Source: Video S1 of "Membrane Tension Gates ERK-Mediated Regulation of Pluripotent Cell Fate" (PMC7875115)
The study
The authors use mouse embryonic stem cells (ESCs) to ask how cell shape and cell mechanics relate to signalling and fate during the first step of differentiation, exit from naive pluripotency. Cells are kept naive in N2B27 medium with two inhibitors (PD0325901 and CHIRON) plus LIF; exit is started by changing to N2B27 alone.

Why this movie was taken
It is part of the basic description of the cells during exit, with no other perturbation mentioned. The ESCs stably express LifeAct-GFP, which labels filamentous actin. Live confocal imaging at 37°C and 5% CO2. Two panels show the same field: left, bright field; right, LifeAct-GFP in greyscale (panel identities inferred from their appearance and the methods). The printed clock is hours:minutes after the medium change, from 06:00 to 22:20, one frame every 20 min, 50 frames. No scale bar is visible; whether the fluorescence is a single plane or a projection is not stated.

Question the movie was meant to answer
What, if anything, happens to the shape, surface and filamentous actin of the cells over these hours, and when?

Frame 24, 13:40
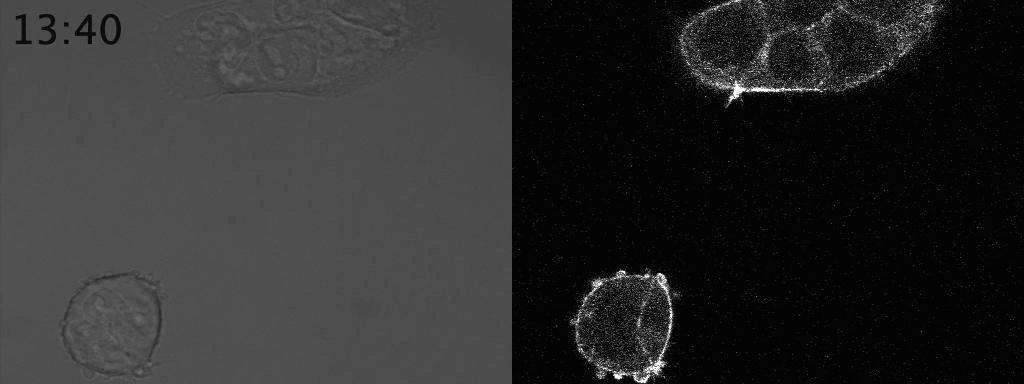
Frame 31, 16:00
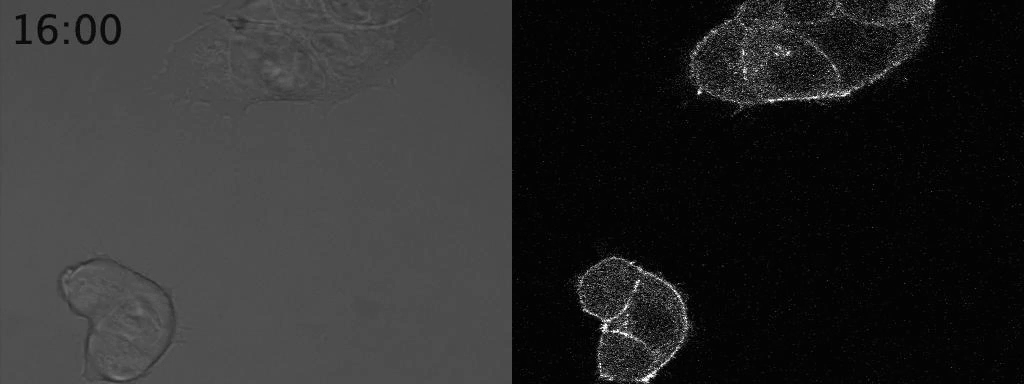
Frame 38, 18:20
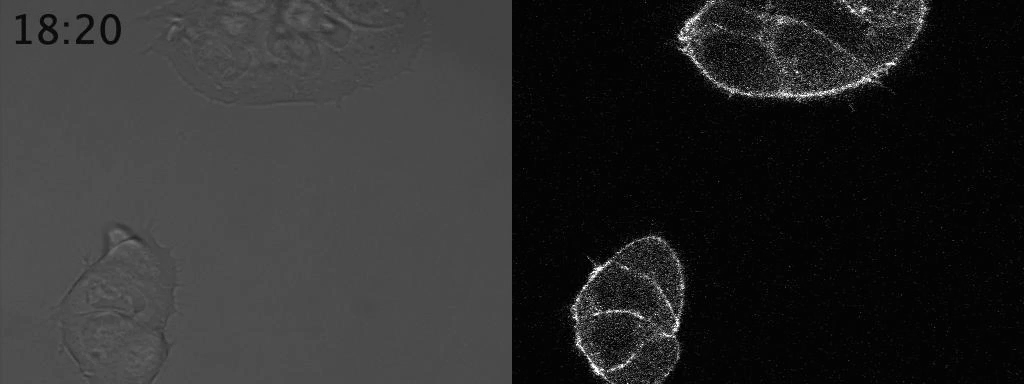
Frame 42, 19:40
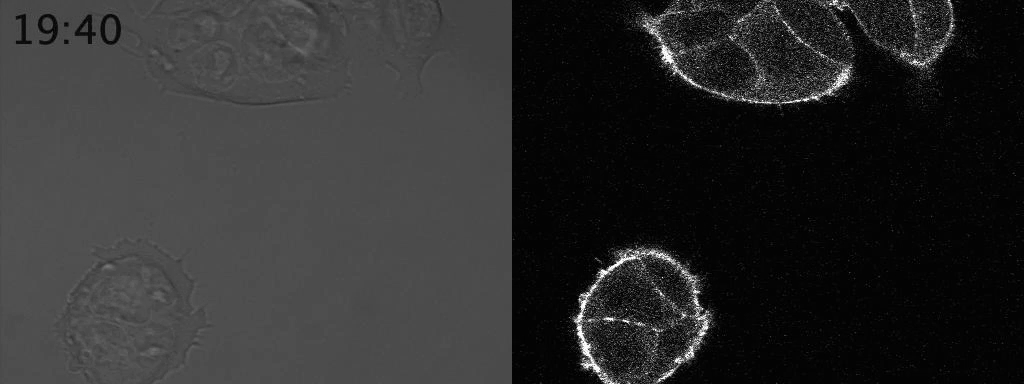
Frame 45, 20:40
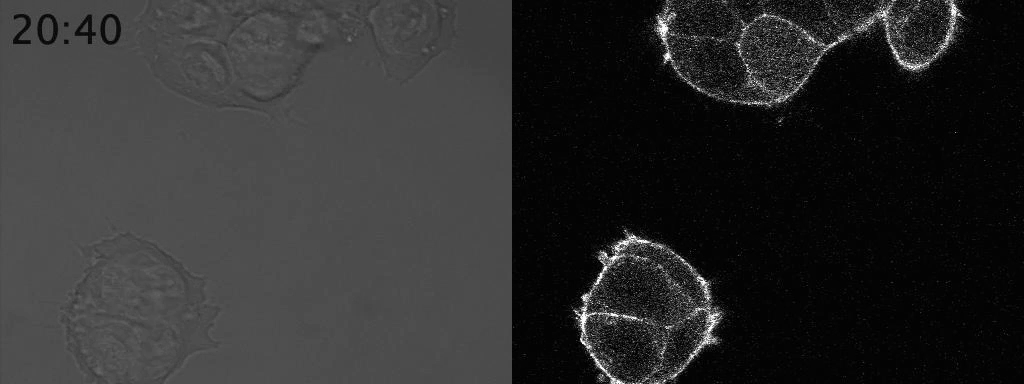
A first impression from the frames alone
Blebs vanish within one frame as a cell enters mitosis, and the partner partly smooths too. Frames: both cells bleb at 15:20. At 15:40 the pair is nearly circular, the larger cell has lost its dark nuclear zone, and only a few bumps remain, mainly on the partner. Blebs return at 16:40-17:40, then the surface is nearly smooth again at 18:00 when the partner enters mitosis. Established: mitotic cells raise cortical tension and ERM phosphorylation. Inference: mitosis overrides the blebbing state reversibly. The partner's reduced blebbing raises the possibility of mechanical coupling across the contact, although ordinary waxing and waning could explain it.

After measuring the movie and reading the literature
A dividing stem cell briefly stops blebbing
In one mouse stem cell leaving its naive state, the visible actin-lined blebs disappear in the one frame in which it rounds up to divide and are back on its daughters within 40 minutes; a calming effect on the touching neighbour is not shown.

Embryonic stem cells leaving naive pluripotency bleb for hours before they spread. What happens when one divides, and does its neighbour respond? The tests that would settle the cause (a DNA marker, phospho-ERM, tension, faster frames, many doublets) cannot be run on these files.

One cell gives a complete cycle. The larger cell of the lower pair has protrusions in all 24 frames from 07:40 to 15:20. At 15:40 its coverage is 0.006, about fifty times below its lowest earlier value. Its dark nuclear zone fills in at the same frame, and twenty minutes later there are two daughters. The drop holds in 27 of 27 settings. The daughters bleb again by 16:20. Bright field looks smooth too, but my bright-field measure did not detect the loss, so that agreement is by eye.

The second dividing cell is also smooth, making 2 of 2, but blebs did not return after it. Reversibility is therefore 1 of 2. Smooth surfaces also occur without visible division elsewhere in the field.

The likely reading is the ordinary one: mitotic rounding removes the dividing cell's blebs. A review states that mitotic cells stiffen, activate ERM proteins and rarely bleb in early mitosis. The link to ERM or tension is untested here.

The partner does not make a case for coupling. At 15:40 it is at 0.354, second lowest of 25, but it was 0.406 one frame earlier and had been lower at 08:00. It is quieter still after its neighbour has left mitosis. At 18:00 the partner enters mitosis and the two non-dividing cells fall from 0.69 to 0.16. That fits coupling, but spiky edges follow instead of round blebs, so final exit from blebbing explains it as well.

The source paper plots the dip without explaining it. Figure S1B appears to follow this cell: the count falls from 6 to 1 at about 15.7 h and soon recovers. Its 'spreading' line at about 18.3 h coincides with the neighbour's division. The plot and images do not agree perfectly around 17h40, and several traces in Figure S1D have bleb-free gaps of unstated cause. Searches of article and supplement found no passage on mitosis and blebs.

What is left as new is one example, in one group, of a known mitotic behaviour in a cell that blebs in interphase. Coupling is unproven and unlikely.

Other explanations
1. Mechanical coupling that smooths interphase neighbours (about 10%). For: partner second lowest of 25 at 15:40; both non-mitotic cells smooth at 18:00. Against: at 15:40 the partner was hardly lower than the frame before (0.354 against 0.406), and it became quieter after its neighbour left mitosis; left and right coverage before mitosis is uncorrelated over 13 frames (r = 0.17), which does not exclude a mitosis-specific effect.
2. Random waxing and waning for the mitotic cell (about 5%). For: smooth frames without visible division in the upper field. Against: 0 of 24 earlier frames of this cell come near 0.006, and it coincides with loss of the nuclear zone.
3. Focus or plane change, or blebs without actin (about 5%). For: the source method counts only actin-filled blebs and uses a z stack, whereas the movie may be one plane. Against: bright field looks smooth, the LifeAct outline is sharp, and the authors' z-stack count also dips.
4. At 18:00, permanent exit from blebbing into spreading rather than a response to the neighbour's mitosis (about 65% for the non-mitotic cells). For: spiky edges follow. Timing cannot separate the two.

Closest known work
Nearest: PMC7423972, review of mitotic rounding (passages opened). Same: mitotic cells round, stiffen, activate ERM proteins and rarely bleb in early mitosis. Differs: no interphase-blebbing ESC losing and regaining blebs in the passages read. Left as new: one such on-off-on example.
PMC7875115, source (opened): same cell and dip; no link to mitosis.
PMC8349555, ESC division in colonies (passages opened): reports contractions and blebbing in peripheral ESCs and polar instabilities in division; a partial contrast, since it shows that dividing ESCs can be unstable at cytokinesis.
PMC7594744, ESC exit follows mitosis (passages opened): links division to exit; no bleb result in the passages returned.
PMC10165398 (abstract only): ERM activation in interphase rounding.

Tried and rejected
First group outline measure gave 0.21 and 0.20 at frames 30-31 and 0.17 at 37-38, but could not assign blebs to cells; replaced by hand-placed junction ends. Bright-field shell roughness failed to separate blebbing from smooth frames. Centre-to-edge ratio in the narrow right wedge is unreliable (0.81 at frame 36), and the patch measure of a check overlaps junctions, so the right cell's mitosis rests on images and its two daughters. Frame 31 is left out of the per-cell measure because the shape is concave. Mann-Whitney on the partner before and after (p = 0.004) is descriptive only, as frames are serially dependent. Upper-group divisions occur after blebbing ended. mmc4 and mmc5 give no test.

